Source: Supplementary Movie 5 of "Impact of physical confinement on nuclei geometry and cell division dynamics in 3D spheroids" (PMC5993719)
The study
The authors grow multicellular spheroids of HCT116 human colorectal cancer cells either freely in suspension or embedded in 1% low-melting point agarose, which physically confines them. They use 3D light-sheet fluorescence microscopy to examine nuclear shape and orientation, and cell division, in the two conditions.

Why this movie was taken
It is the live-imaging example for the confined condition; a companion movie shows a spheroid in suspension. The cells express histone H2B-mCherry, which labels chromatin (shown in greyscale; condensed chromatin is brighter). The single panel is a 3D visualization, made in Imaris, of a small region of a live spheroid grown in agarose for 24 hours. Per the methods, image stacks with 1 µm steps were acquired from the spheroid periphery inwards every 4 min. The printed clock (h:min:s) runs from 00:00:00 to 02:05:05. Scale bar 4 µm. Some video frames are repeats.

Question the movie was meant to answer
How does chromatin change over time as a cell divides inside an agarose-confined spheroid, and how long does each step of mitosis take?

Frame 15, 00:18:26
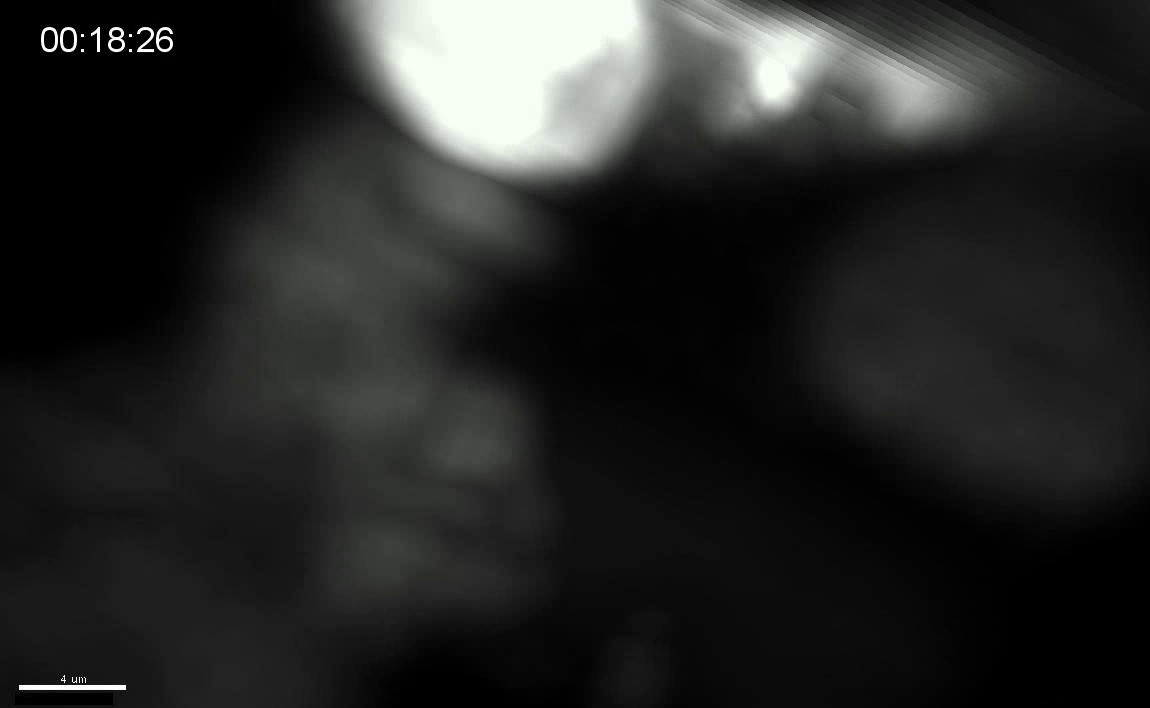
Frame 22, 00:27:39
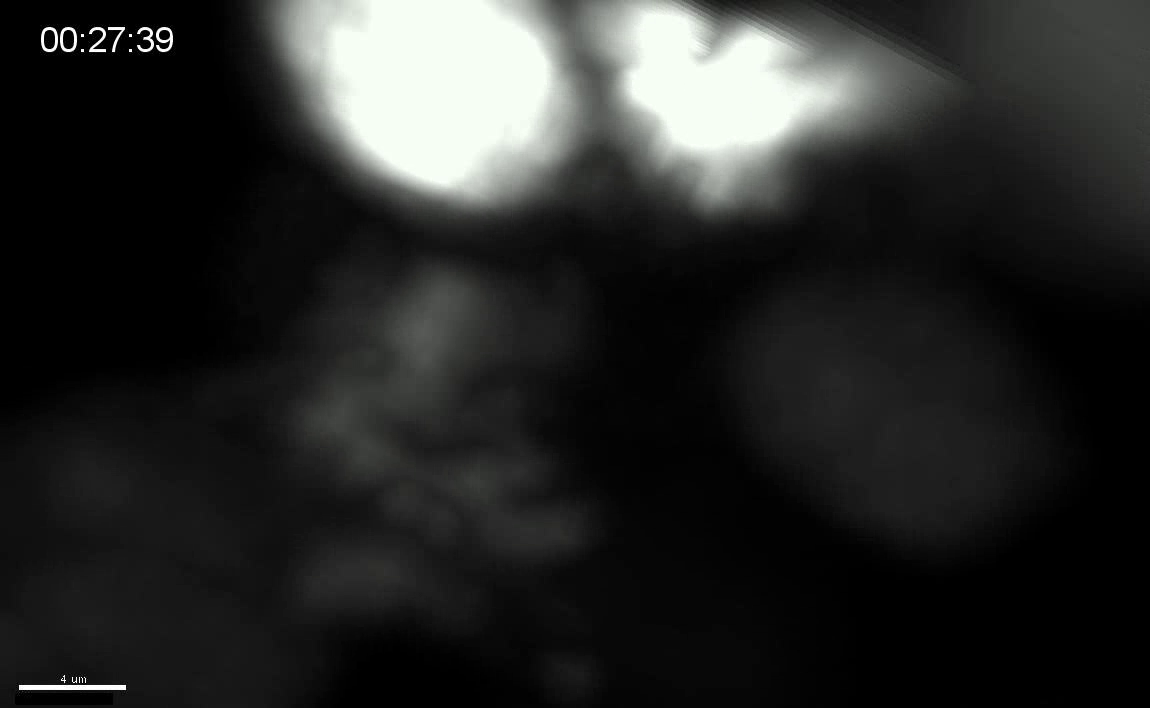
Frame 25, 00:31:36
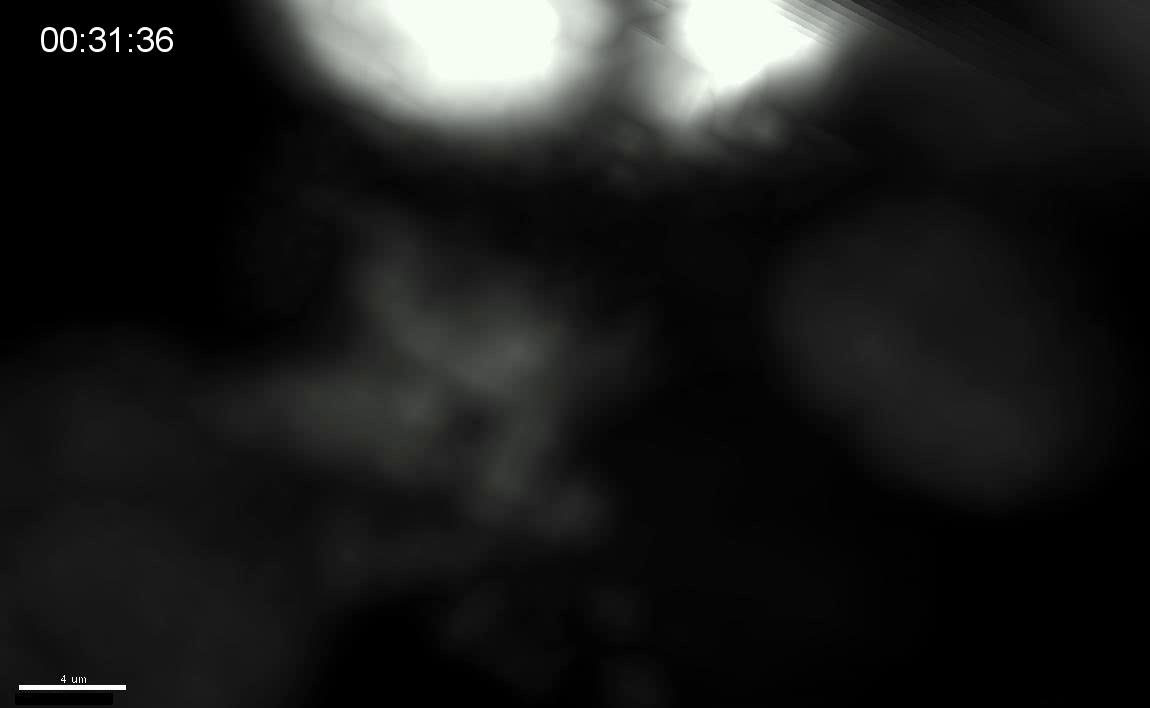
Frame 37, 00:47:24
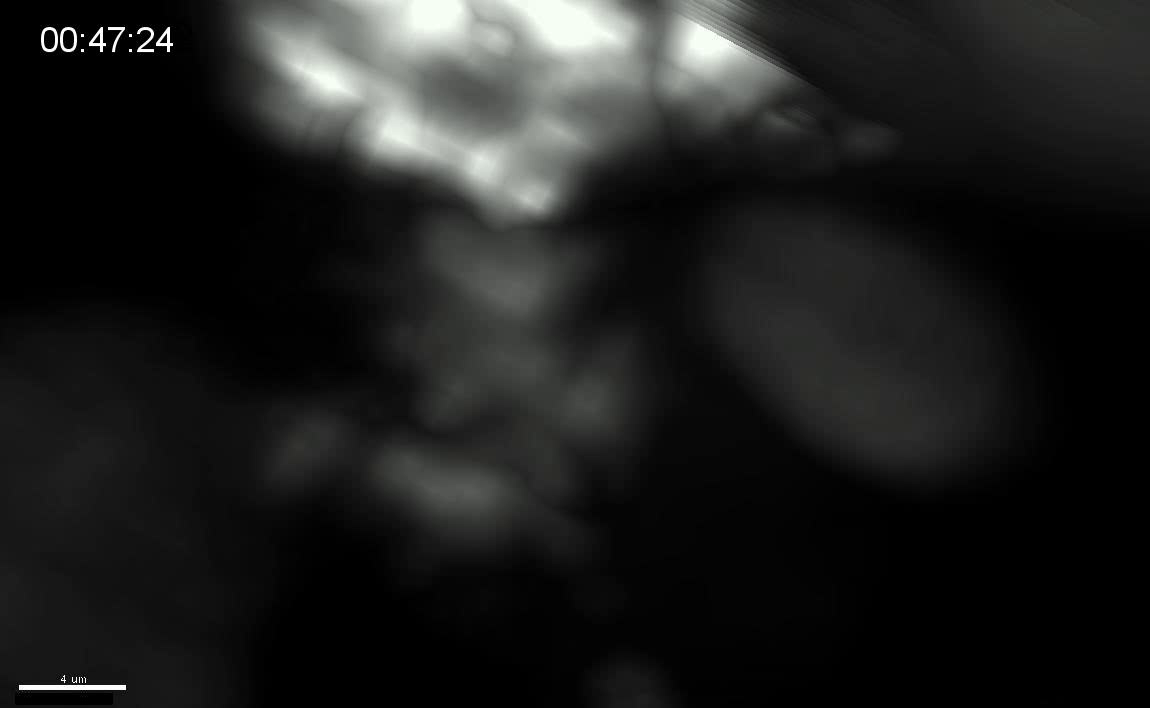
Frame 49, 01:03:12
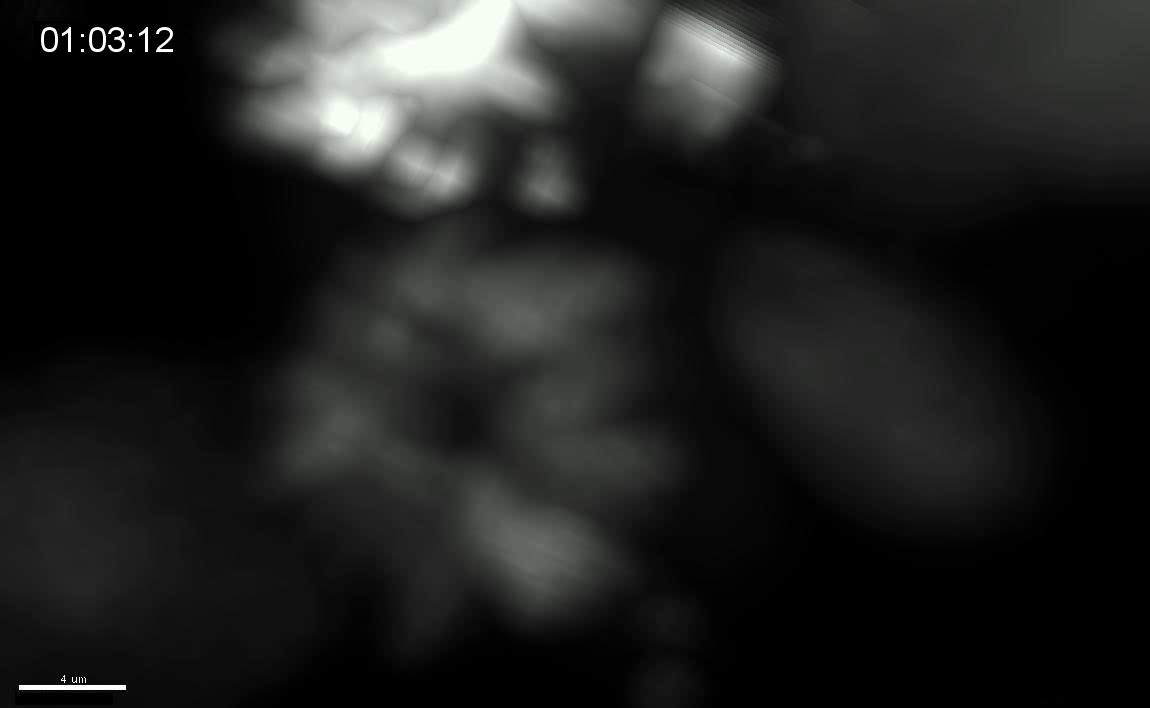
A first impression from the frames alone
Slow mitosis, with most of the extra time spent as scattered chromosomes before the ring. Seen: chromatin is clumped by 00:18:26, stays as shifting bars and rods until about 00:55, is a ring by 01:00-01:03, and is divided by about 01:44. That is roughly 82-86 min from condensation to separation. The earlier notes put the companion suspension cell at about 36-40 min, with a ring after about 8 min. Known: unattached kinetochores hold the checkpoint. Inference: the delay falls in bipolar spindle assembly or chromosome capture, before the plate forms, rather than in anaphase. Light damage, depth changes and cell-to-cell variation could also account for it, since this is one cell.

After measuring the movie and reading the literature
Squeezed cancer cell stalls while gathering its chromosomes
In one agarose-confined cancer cell, about 42 minutes passed before the scattered chromosomes formed a visible ring and about 84 minutes before they separated, versus roughly 10 and 31-40 minutes in two unconfined cells; the paper itself already reports this kind of delay before alignment.

The timing holds; its cause cannot be tested here. There is no spindle or kinetochore marker, no release from agarose, no low-light control and no volume to rotate.

Repeated frames were identified, leaving 32 distinct images about 4 min apart. The central confined cell has a smooth nucleus at 10.5 min, is uneven at 14.5 and broken into bars by 18-24 min. For the next half hour its chromosomes lie as separate rods that change position. Centre-to-surround brightness stays at 0.82 or above until 55 min, then falls to 0.46-0.63 between 59 and 76 min as a ring appears. The hole fills from about 80 min and two sets part at 100-104 min. Condensation to ring took about 42 min, and to first separation about 84.

In a freely growing spheroid, Movie 4, one cell formed a ring 8-12 min after condensation and divided after about 40. One in Movie 2 took about 9 and 31 min. Between 62% and 75% of the target's extra time thus precedes its visible ring.

Several measurements go against that split. The index missed cell B's ring when edge-on and gave weak values for it at one face-on time, and the target shows brief weak dips at 24, 44 and 55 min. The second confined cell, unmentioned in the legend, was equally slow at about 80 min, but showed a dark centre only 8-12 min after break-up. So slow mitosis is seen in 2 of 2 confined cells, delay before the ring in 1 of 2. That second cell is cropped and partly saturated.

The source paper already makes the main point. Figure 4 gives median prometaphase of 23.1 min in agarose against 14.4 in suspension, unchanged metaphase, and the text gives 22% versus 1% over 40 min. The authors infer impaired spindle assembly or positioning and checkpoint activation. The longest confined bar, about 63 plus 20 min, matches this cell, which may be that bar (inference). It is an extreme example, not a typical one. PDMS-confined spheroids show mitotic arrest and fewer two-pole spindles, consistent with the same cause. Light can also slow alignment.

What I did not find in the paper is a split of prometaphase at ring formation; it stresses a persistent ring. The early-delay reading is a small refinement resting on one cell. Re-scoring the authors' 50 confined and 98 control cells for ring onset, with each volume turned face-on, would settle it.

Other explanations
1) Light damage. For: strong illumination prolongs mitosis and delays alignment in RPE1 cells (PMC10620154); two neighbours are slow together. Against: controls are described under one live-imaging protocol and the paper compares 98 with 50 cells. Dose is not stated in the passages read and agarose may change it. About 20%. Untested.

2) Cell-to-cell variation. For: many confined cells in Fig 4b have prometaphase of only 10-25 min and one control lasts about 58 min; the movie is a chosen example. Against: 22% versus 1% with prometaphase over 40 min. The confined group is shifted, but this cell alone cannot show it. About 20%.

3) Viewing angle or depth hides an earlier ring. For: fixed 3D view, shifting volume; cell B's known ring scored 1.44 once edge-on; bars at 24 and 47 min in the target. Against: at 35-40 min the rods spread over 100-118 µm², about ring size, with bright centres. Does not alter total duration. About 25% for a material change of ring onset.

4) Playback, saturation or bleaching artefact: under 3% for the target (repeats accounted for, clock even, target unsaturated through the ring stage). Cell 2 is affected by saturation and cropping.

5) Multipolar intermediate: daughter chromatin is lobed after 104 min, but lobes can be an oblique ring. About 10%.

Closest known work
Nearest: PMC5993719 (opened; source). Same cells, delay, conclusion and proposed mechanism. All that is left as new is where within prometaphase the time goes, in 1 of 2 cells.
PMC3848935 (passages opened): PDMS-confined spheroids accumulate mitotic cells; only 63.6% show two poles, 22.7% one and 9.1% three, rounding intact. Supports a spindle-assembly cause, but from fixed sections with no stage timing.
PMC5832872 (opened): orders human prometaphase as rosette, congression, equatorial ring, bi-orientation. Same stages, no confinement.
PMC10620154 (opened): light alone lengthens mitosis and delays alignment; the main rival.
PMC4696517 (passages opened): MDCK mitosis between micropillars; no spheroid and no ring timing in those passages.
PMC7063569, PMC7423972, PMC10936824 (abstracts only): confinement or compression and spindle faults in single cells or layers.

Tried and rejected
Bright upper cell as a clean replicate: total time usable, stages not, since it is cropped and saturated. Right-hand bright object: cut by the volume edge, not staged. Outline solidity and brightness variation before 15 min: masks merged with neighbouring nuclei, not used. Movie 1: too coarse for single-cell timing. Movie 7: no time axis. A tripolar division from lobed daughters: not resolvable. Absolute intensity as a condensation measure: brightness jumps between volumes. Ring index as a stand-alone stage detector: fails on edge-on rings and on the cell A rosette, so used only alongside the images.

